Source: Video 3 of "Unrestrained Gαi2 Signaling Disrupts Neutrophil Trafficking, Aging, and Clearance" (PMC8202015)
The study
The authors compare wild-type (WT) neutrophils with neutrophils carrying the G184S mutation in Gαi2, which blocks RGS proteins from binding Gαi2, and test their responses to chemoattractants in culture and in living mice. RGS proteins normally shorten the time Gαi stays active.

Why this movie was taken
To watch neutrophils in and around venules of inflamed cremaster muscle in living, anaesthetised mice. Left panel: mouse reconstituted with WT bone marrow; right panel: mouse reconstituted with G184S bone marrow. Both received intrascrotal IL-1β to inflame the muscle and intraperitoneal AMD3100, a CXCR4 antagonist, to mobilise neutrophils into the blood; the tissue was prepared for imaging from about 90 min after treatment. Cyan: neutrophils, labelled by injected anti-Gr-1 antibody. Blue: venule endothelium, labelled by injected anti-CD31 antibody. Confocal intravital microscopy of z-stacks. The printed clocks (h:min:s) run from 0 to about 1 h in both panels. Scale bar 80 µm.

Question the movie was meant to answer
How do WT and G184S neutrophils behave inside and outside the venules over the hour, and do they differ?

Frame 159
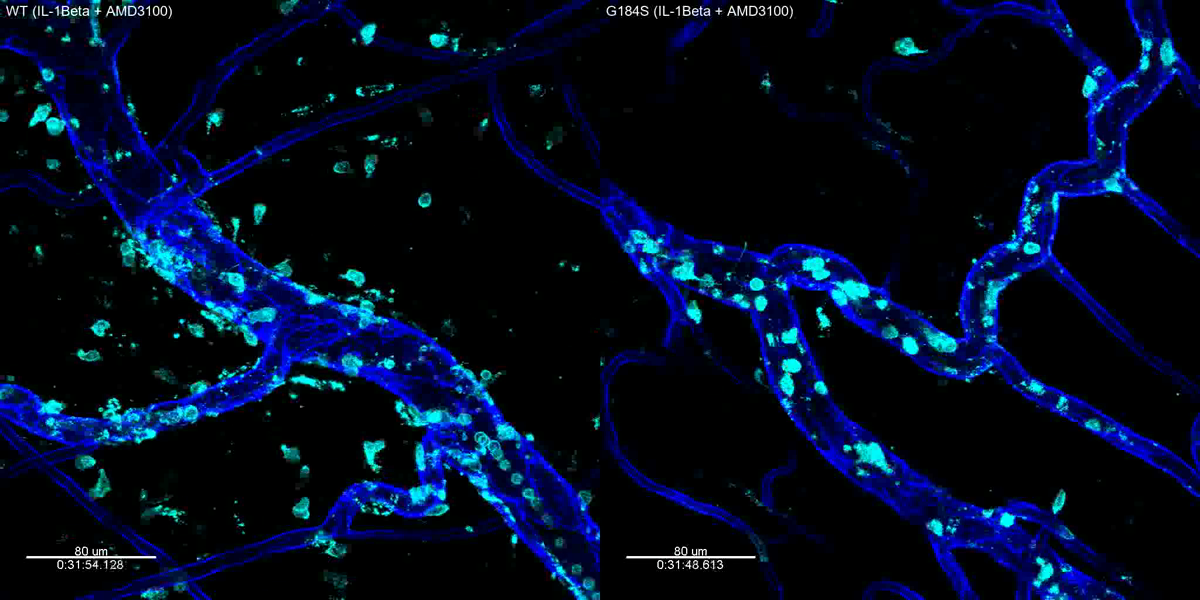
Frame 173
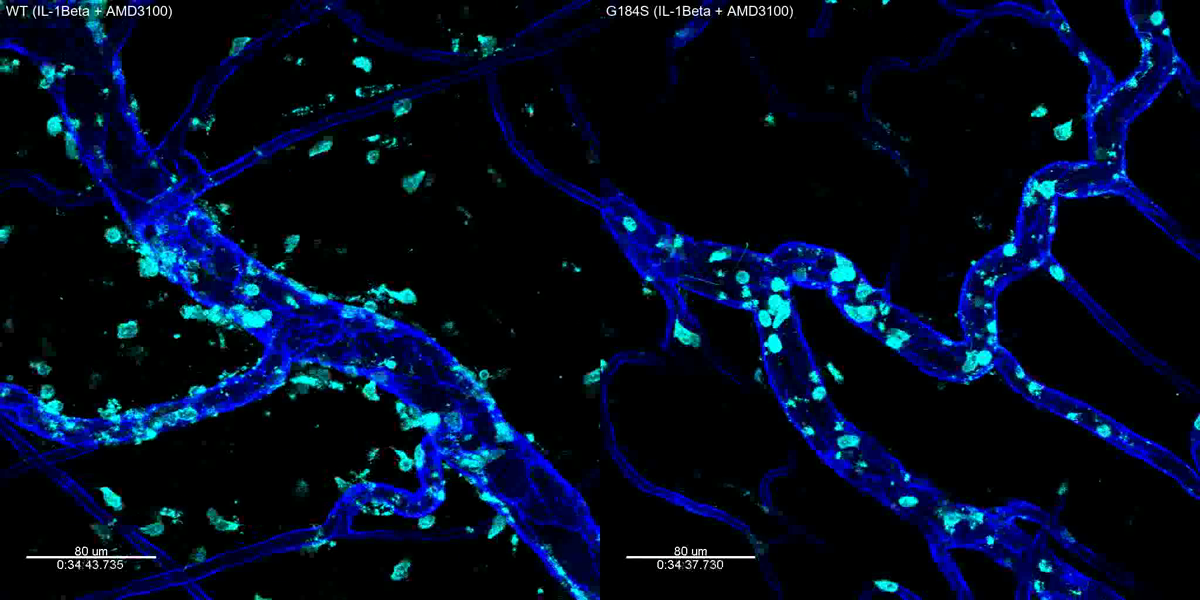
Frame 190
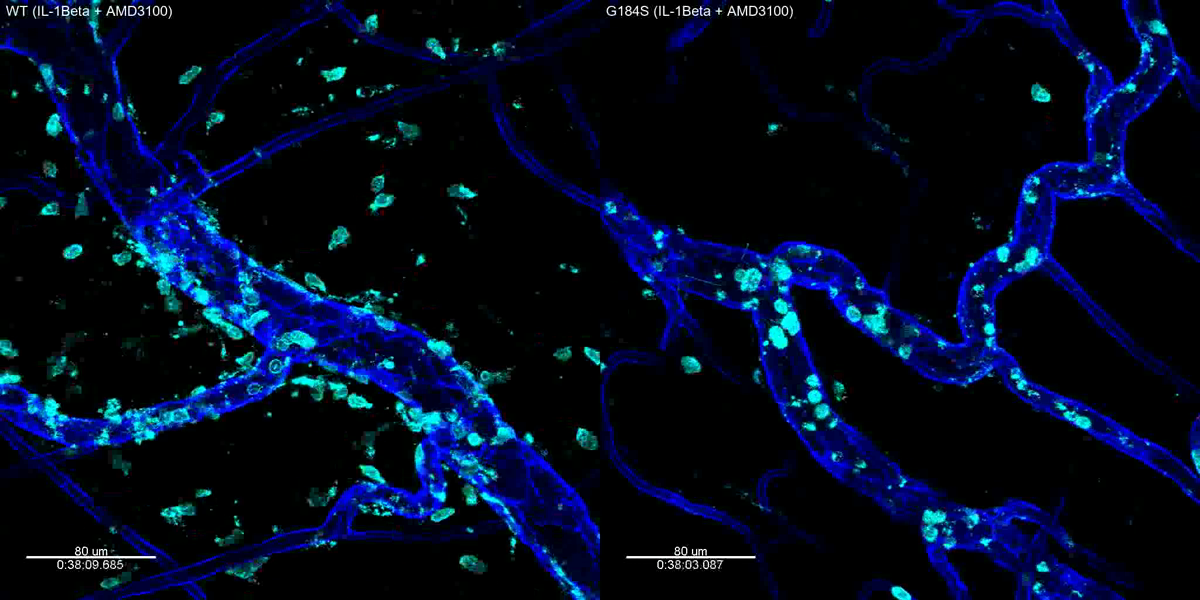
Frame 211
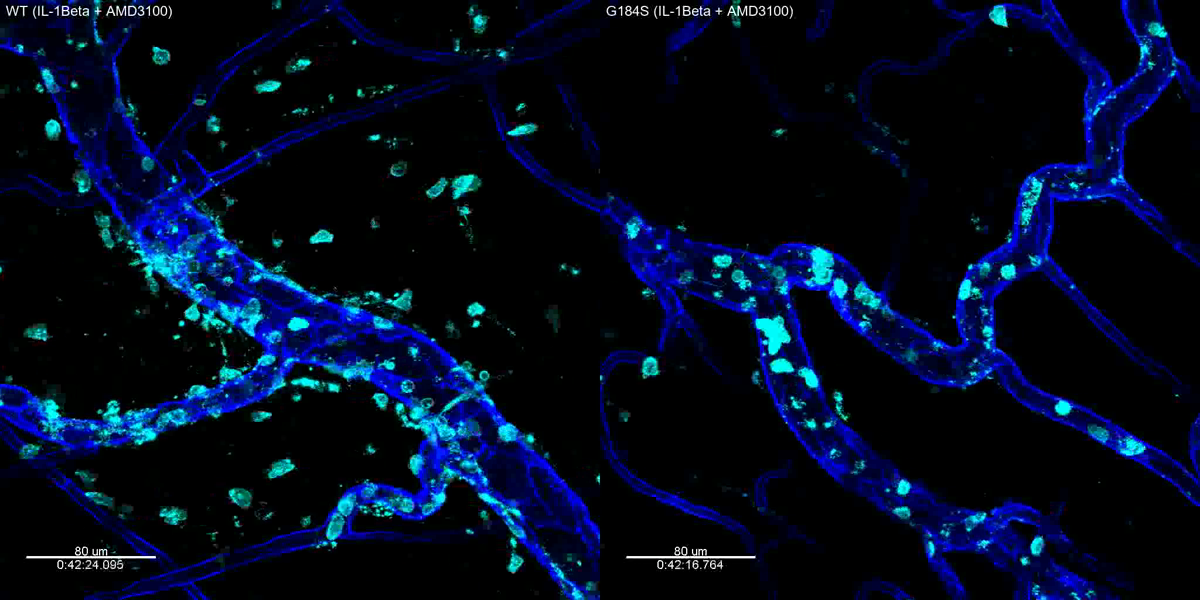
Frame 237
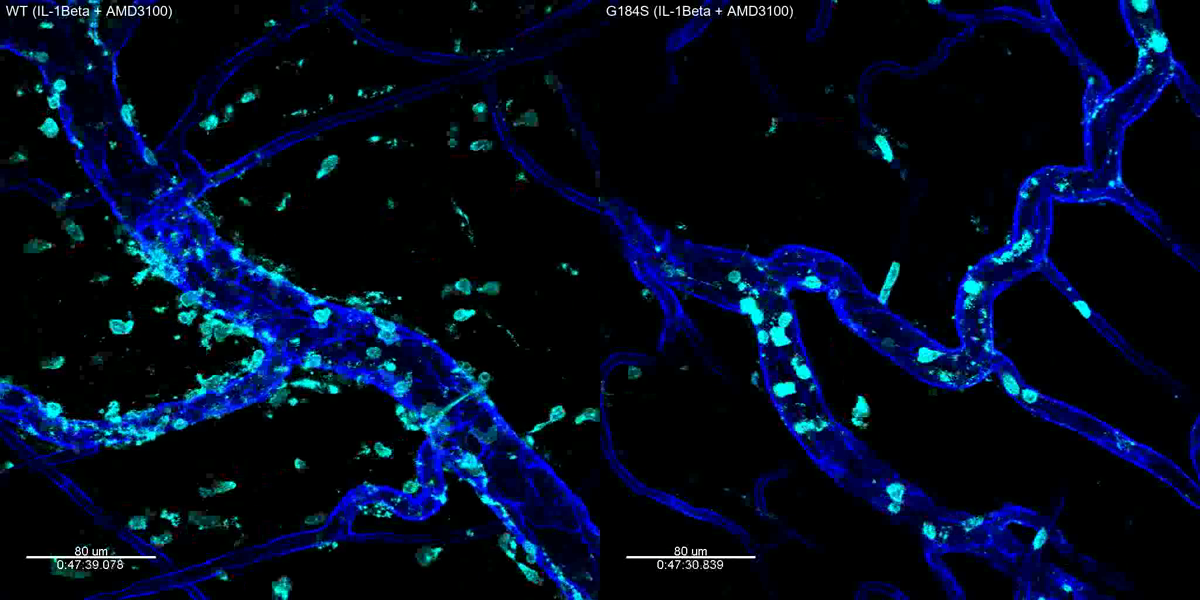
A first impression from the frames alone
Mutant cells outside the venule apparently go back inside. Seen: three cells pass from outside to within the venule outline at about 28.5–29.5, 41.5–42 and 59–60 min, with tails trailing outside. At least two had been seen emerging only minutes before. All occur in one region. Established: reverse transendothelial migration has been described in inflamed cremaster. Inference: prolonged Gαi2 signalling may weaken the outward directional cue, making net exit inefficient. Sliding over the vessel looks identical in projection.

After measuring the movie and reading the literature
Mutant neutrophils cross back over the venule outline
Three mutant white blood cells outside a small vein do move back across its outline, but this flattened movie cannot show whether they re-entered the blood or crawled along the vein's outer surface, and cells in the normal mouse cross outlines too.

Whether these cells re-entered the blood cannot be tested in this file, because depth has been flattened away. Lumen entry is shown in 0 of 3 events.

Neutrophils usually leave a venule once, outward; return to the lumen is called reverse transendothelial migration. The first reader thought three Gαi2-G184S cells did this. All three do cross the venule's outline from outside, at about 28.5, 42 and 59 min, two with a tail clearly outside afterwards. Drift and duplicate frames do not create this. Two of three had emerged minutes earlier; the first had walked in from distant tissue. The sites span about 70 µm.

The best-followed cell, event 1, moves obliquely across the outline, and about four and a half minutes after crossing a tailed cell leaves the far side into tissue. The simplest reading is one cell crawling over or under the vessel. It is not proven: a second tissue cell met it, they may have swapped, and a cell is left inside the outline. Its speed, 16.4 µm/min, resembles its tissue speed, 14.0, but the paper shows luminal sliding at 15, so speed does not discriminate. Two threads left along its path stay fixed, within 2 px in 48 and 52 of 61 frames; static control lines reached 41. That mildly favours the wall.

In event 2 identity is lost in a merge. Event 3 is cut off by the end. Both could be true or partial reverse migration.

Overlap without entry does happen in this panel: a mutant cell passes across a thin capillary and carries on. Similar venule crossings occur in the WT panel, 4 clear among 18 tracks reviewed, against 5 clear in G184S. The selections differ, each genotype is one field, and the automatic tally is noisy, so no genotype effect is supported.

Sampled frames of Videos 4 and 5 show no repeat, but those clips are short and chosen. The paper's cremaster Results, Discussion, Figure 5 and Supplementary Figures 5-6 do not report re-entry from tissue. Reverse migration itself is established and rare with IL-1β in young mice.

My conclusion: perivascular crawling seen in projection, about 60%; true re-entry of at least one cell, about 25%; an effect of the mutation, about 5%. Re-slicing the original stacks would decide it.

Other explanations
1. True re-entry into the lumen in at least one of 3 cells: about 25%. For: 2 of 3 emerged minutes before and returned with a tail outside; entering cells mingle with luminal cells. Against: 0 of 3 seen released into flow; rare with IL-1β in young mice (<5%; negligible).
2. Partial exit, the cell shuffling between endothelium and outer wall without reaching the lumen: about 30% for events 2 and 3; overlaps the best explanation because the cell stays abluminal.
3. Identity error as a full account: under 10%; event 1 is continuous to frame 150, event 2 is confounded after 209.
4. Drift, focus or splicing: under 3%; drift is slow, about 10 px over the hour.
5. Effect of the mutation: about 5%. One mouse field each, very different cell density, no denominator, crossings in both panels.

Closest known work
Nearest: PMC8284598 (opened): reverse transendothelial migration in IL-1β-inflamed venules, about 20% of crossings in aged mice, negligible in young, driven by CXCR2 desensitisation and abolished by neutrophil GRK2 loss. Same stimulus, imaging and definition (partial or full exit then return); differs in requiring lumen re-entry and in having no RGS mutation. Left as new: only whether G184S cells do this, which is not shown here.
PMC7190919 (opened): under 5% with IL-1β alone in cremaster, about 20-40% with LTB4 or ischaemia-reperfusion.
PMC4504024 (opened): LTB4 and elastase drive reverse migration in cremaster.
PMC10431918 (opened): extravasating neutrophils stretch and detach late from the basement membrane, a known source of wall-anchored tails; no re-entry described in the passages read.
Abstracts only: PMC9672103 and PMC6303217 (abluminal or sub-endothelial crawling), PMC13694715 (faulty detachment). One search found no paper on reverse migration in G184S neutrophils.

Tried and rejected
Automated in/out tally: finds 2 of 3 known events and is dominated by tracking losses; no rate claimed. Depth from colour: the projection discards z. Following event 2 through its merge: ambiguous. Speed as a test of inside or outside: rejected, luminal sliding is similar. Thread fixity as a test: both threads beat all 20 control lines but by a small margin, and anchoring in the lumen is possible. The cell fading at the wall at 68-72 as wash-out into blood: loss of focus as likely.

